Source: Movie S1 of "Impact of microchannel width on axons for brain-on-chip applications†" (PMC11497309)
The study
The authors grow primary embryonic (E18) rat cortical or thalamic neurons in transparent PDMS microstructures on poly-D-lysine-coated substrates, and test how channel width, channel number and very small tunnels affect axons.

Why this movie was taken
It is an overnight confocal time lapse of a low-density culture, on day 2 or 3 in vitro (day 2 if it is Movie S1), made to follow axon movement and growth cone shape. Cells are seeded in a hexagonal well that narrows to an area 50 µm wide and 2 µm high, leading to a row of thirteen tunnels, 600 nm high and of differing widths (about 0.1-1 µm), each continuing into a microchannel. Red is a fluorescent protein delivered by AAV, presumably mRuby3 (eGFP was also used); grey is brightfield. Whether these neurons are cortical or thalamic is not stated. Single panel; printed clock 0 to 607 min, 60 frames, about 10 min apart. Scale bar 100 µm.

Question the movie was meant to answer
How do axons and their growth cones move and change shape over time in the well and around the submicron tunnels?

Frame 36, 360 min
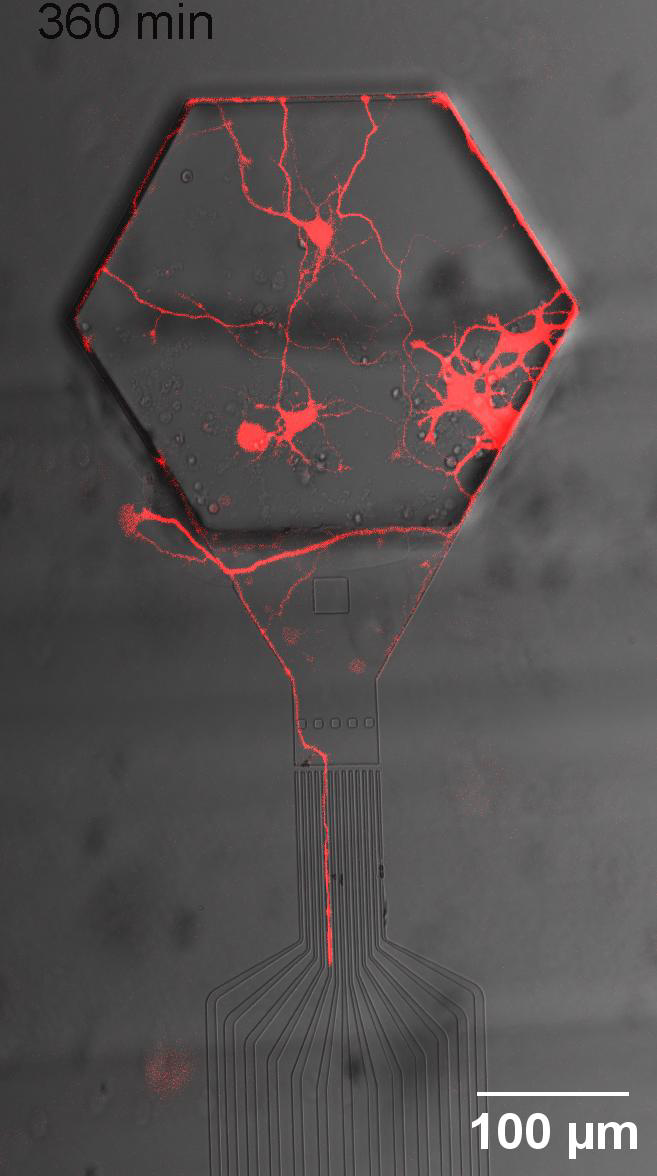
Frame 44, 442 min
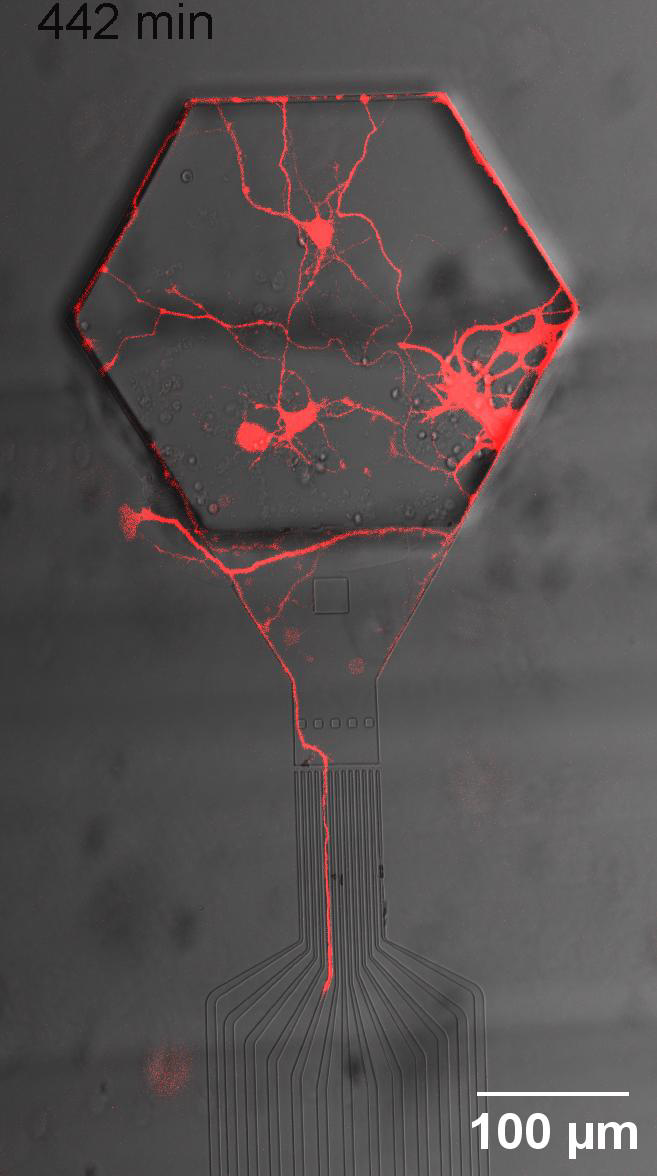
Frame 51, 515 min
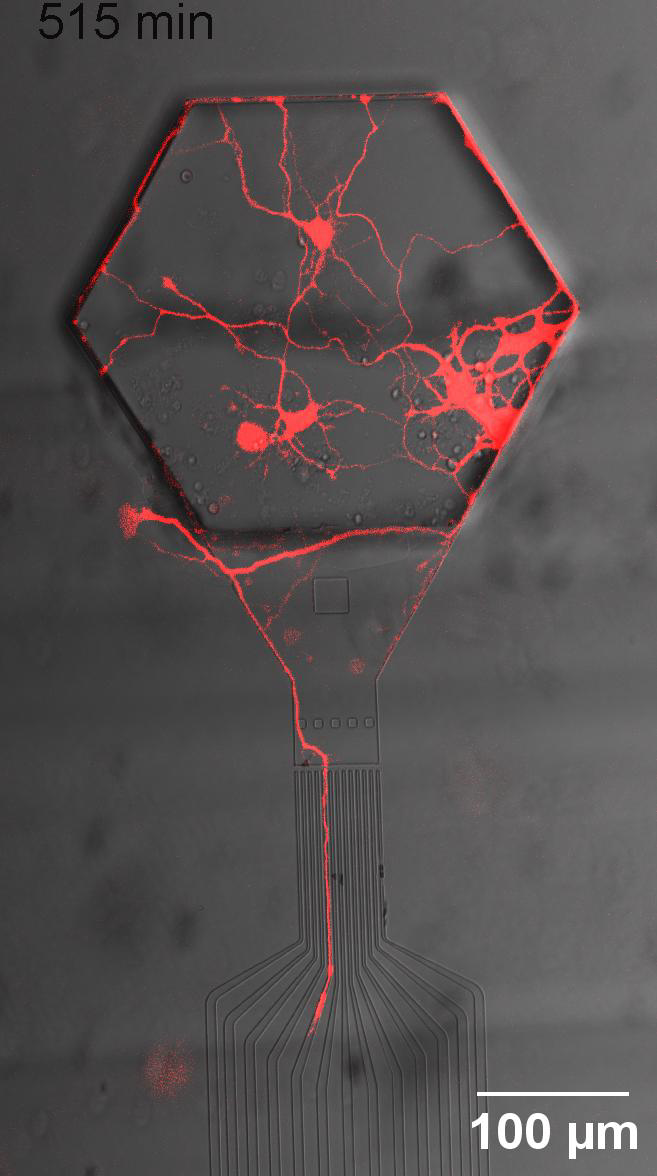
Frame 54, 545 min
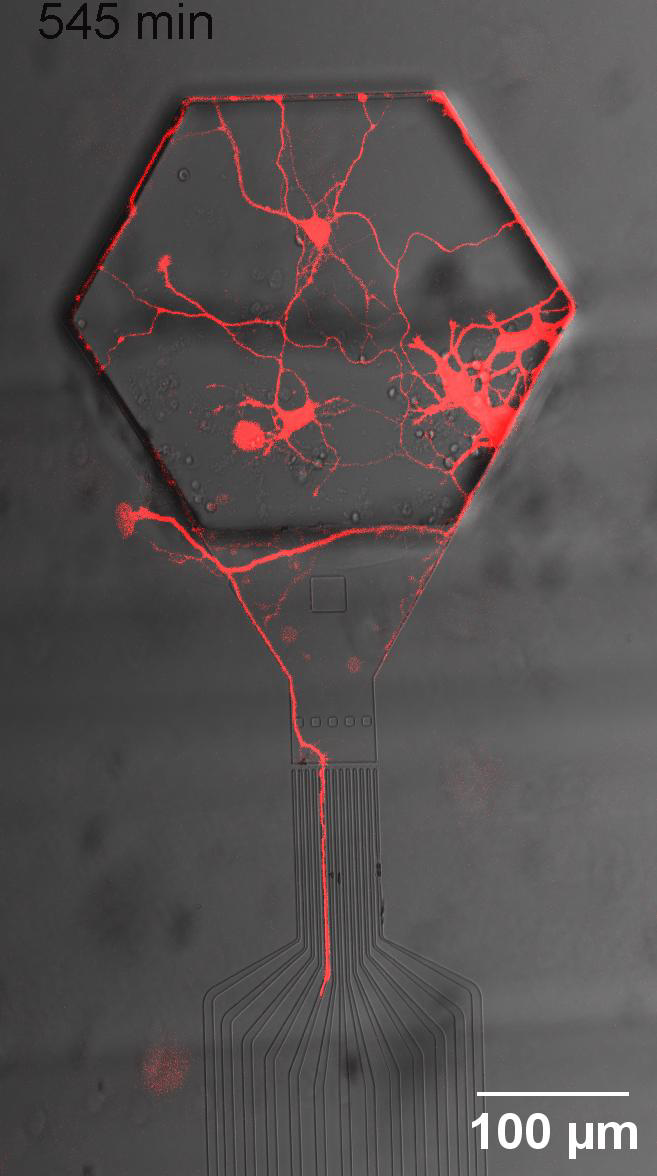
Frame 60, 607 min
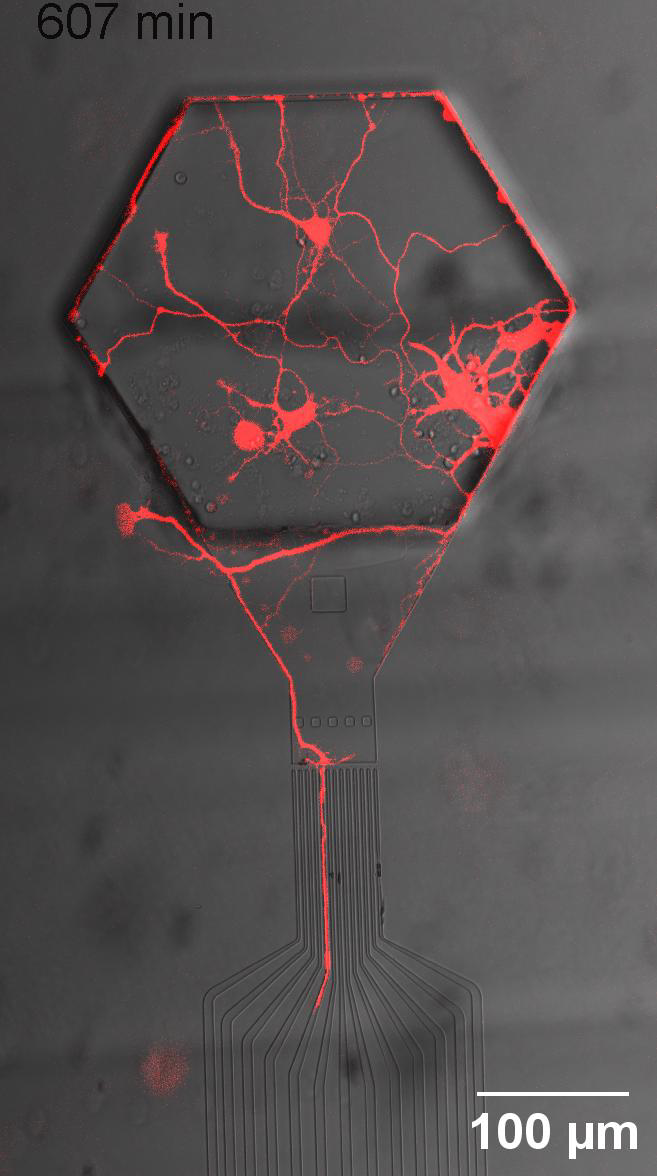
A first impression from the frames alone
Retractions at the bend repeatedly stop at nearly the same place. Frames and measured notes: the tip reaches about 170 µm and falls back to about 153 (442 min), reaches about 180 and falls back to about 155 (545 min), then regains about 15 µm and falls back to about 155 (587-597 min). The gains vary but the fallback position barely does, and it lies just at or inside the bend. Inference: a stable anchor there, such as the end of the bundled microtubules, a firm adhesion, or friction where the shaft presses on the inner corner, may set a floor for retraction while the part beyond is mainly actin-supported. The bend could then act as a ratchet as well as an obstacle.

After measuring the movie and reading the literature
Axon tip hovers past bend; no fixed floor
One axon in a tiny channel stopped gaining ground just past a gentle bend and swung back and forth, and the five places where its retractions stopped were no more alike than the five places where its advances stopped.

What could not be tested comes first. No other movie shows a bend (0 of 2), nothing labels microtubules or adhesions, and the one straight-channel comparison is blurred by compression. The case rests on one axon at one bend with five retractions. The one test that could be run, scatter of retraction against advance end points, came out against the claim but is weak.

The lead axon passes its tunnel, runs down a straight microchannel and meets a 19° bend. The first reader saw it retract several times to nearly the same place and proposed an anchor there. I aligned the frames and tracked the tip at seven settings. The retractions are real: three large ones of 18, 26 and 24 µm end at frames 44, 54 and 59, and the bright growth cone body moves back too.

The fixed floor is not supported. All five retraction end points lie at 13, 24, 26, 16 and 8 µm past the bend (SD 7.2), the five advance end points at 31, 33, 31, 42 and 33 µm (SD 4.7). End points of retraction are not tighter at any of seven settings, although one faint setting reverses slightly if frame 42 is dropped. The three deep ones agree within 8 µm, which a randomly wandering tip matches in 38-51% of runs, or 11% for the faintest edge, where they agree within 3.5 µm. That edge snaps to 16-pixel blocks and at frame 59 follows a wisp ahead of the body. All deep fallbacks lie beyond the corner, not at or inside it.

Simulating a true floor shows the limits: with so few events it would be detected in only 14-52% of runs. A scatter ratio as high as observed arises under a floor in 2-6% of runs at three settings but in 14-24% at the faint one. A floor is disfavoured, not excluded.

In a straight channel (s003) a tip also returns to similar rows, but these coincide with a block edge and its minima are mostly more scattered than its maxima, so I do not count it either way.

What is seen is a stall: 47 µm/h, then 16 µm/h, then no net gain for three hours. Slowing began before the bend, so its cause is untested. Fig. S13 shows another axon tip past a sharper bend, but as a still. Cyclic 15-20 µm retractions without net growth are known in young rat neurons with actin waves (PMC5741660), an untested lead here. The source paper shows only 0-246 min of this movie in Fig. 6C and reports no retraction.

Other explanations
1. Bend-made anchor or ratchet: about 8%. For: 3 of 3 deep retractions end 8-16 µm past the bend. Against: scatter of all 5 end points, no net gain (slope -1.5 to -2.5 µm/h), floor simulations give so high a ratio in only 2-6% of runs at 3 of 4 settings (14-24% at the faint one). Untested: no microtubule or adhesion label.
2. Local anchor not due to the bend (adhesion or consolidated shaft): about 12%. For: a thin remnant stays at about 15 µm at f59. Against: the body retracts beyond it; same scatter.
3. Compression and threshold: cannot make the retractions, which are in luma too, but adds to their apparent exactness. About 5% as the whole reason for the reported coincidence.
4. Stage shift: 0.9 µm vertical, 2.6 px sideways at f53->54; too small, and the retraction began by f53.
5. A ceiling on advances (4 of 5 maxima at 31-33 µm) fits as well as a floor; also untestable with 5 events.

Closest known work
PMC5741660 (opened passages), nearest: rat hippocampal growth cones at 1-2 DIV retract about 15-20 µm as an actin wave arrives, merge and advance, cyclically, with no net elongation. Same: size, cycling, lack of net gain. Differs: flat culture, actin label, no channel; waves not resolvable here.
PMC3705140 (opened passages): growth cone collapse with pull retraction or a halt with stationary central domain. Differs: NG108-15 cells, actin and microtubule labels, no geometry.
PMC4515553 (review, opened passages): turning falls with angle, axons accelerate in narrow channels. Differs: no retraction end points.
PMC11497309 (source, opened): same movie, no such measurement.
Left as new: nothing demonstrated; only one axon's stall past a 19° bend, without a control. Searches matched titles and abstracts only.

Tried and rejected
Colour-only tracking: tip rows clustered at 16-px block edges, so luma and background-subtracted red were added. A check failed in a line fit, replaced by 19. s003: wrong column; in a check the drift search locked onto the 7-px channel pitch; re-tracked with a steadier reference in a check, and its use as evidence against the bend was withdrawn. Positive control with a simulated floor gave only 14-52% power. Bulge or wave timing not tested: sampling every 10 min is too slow.

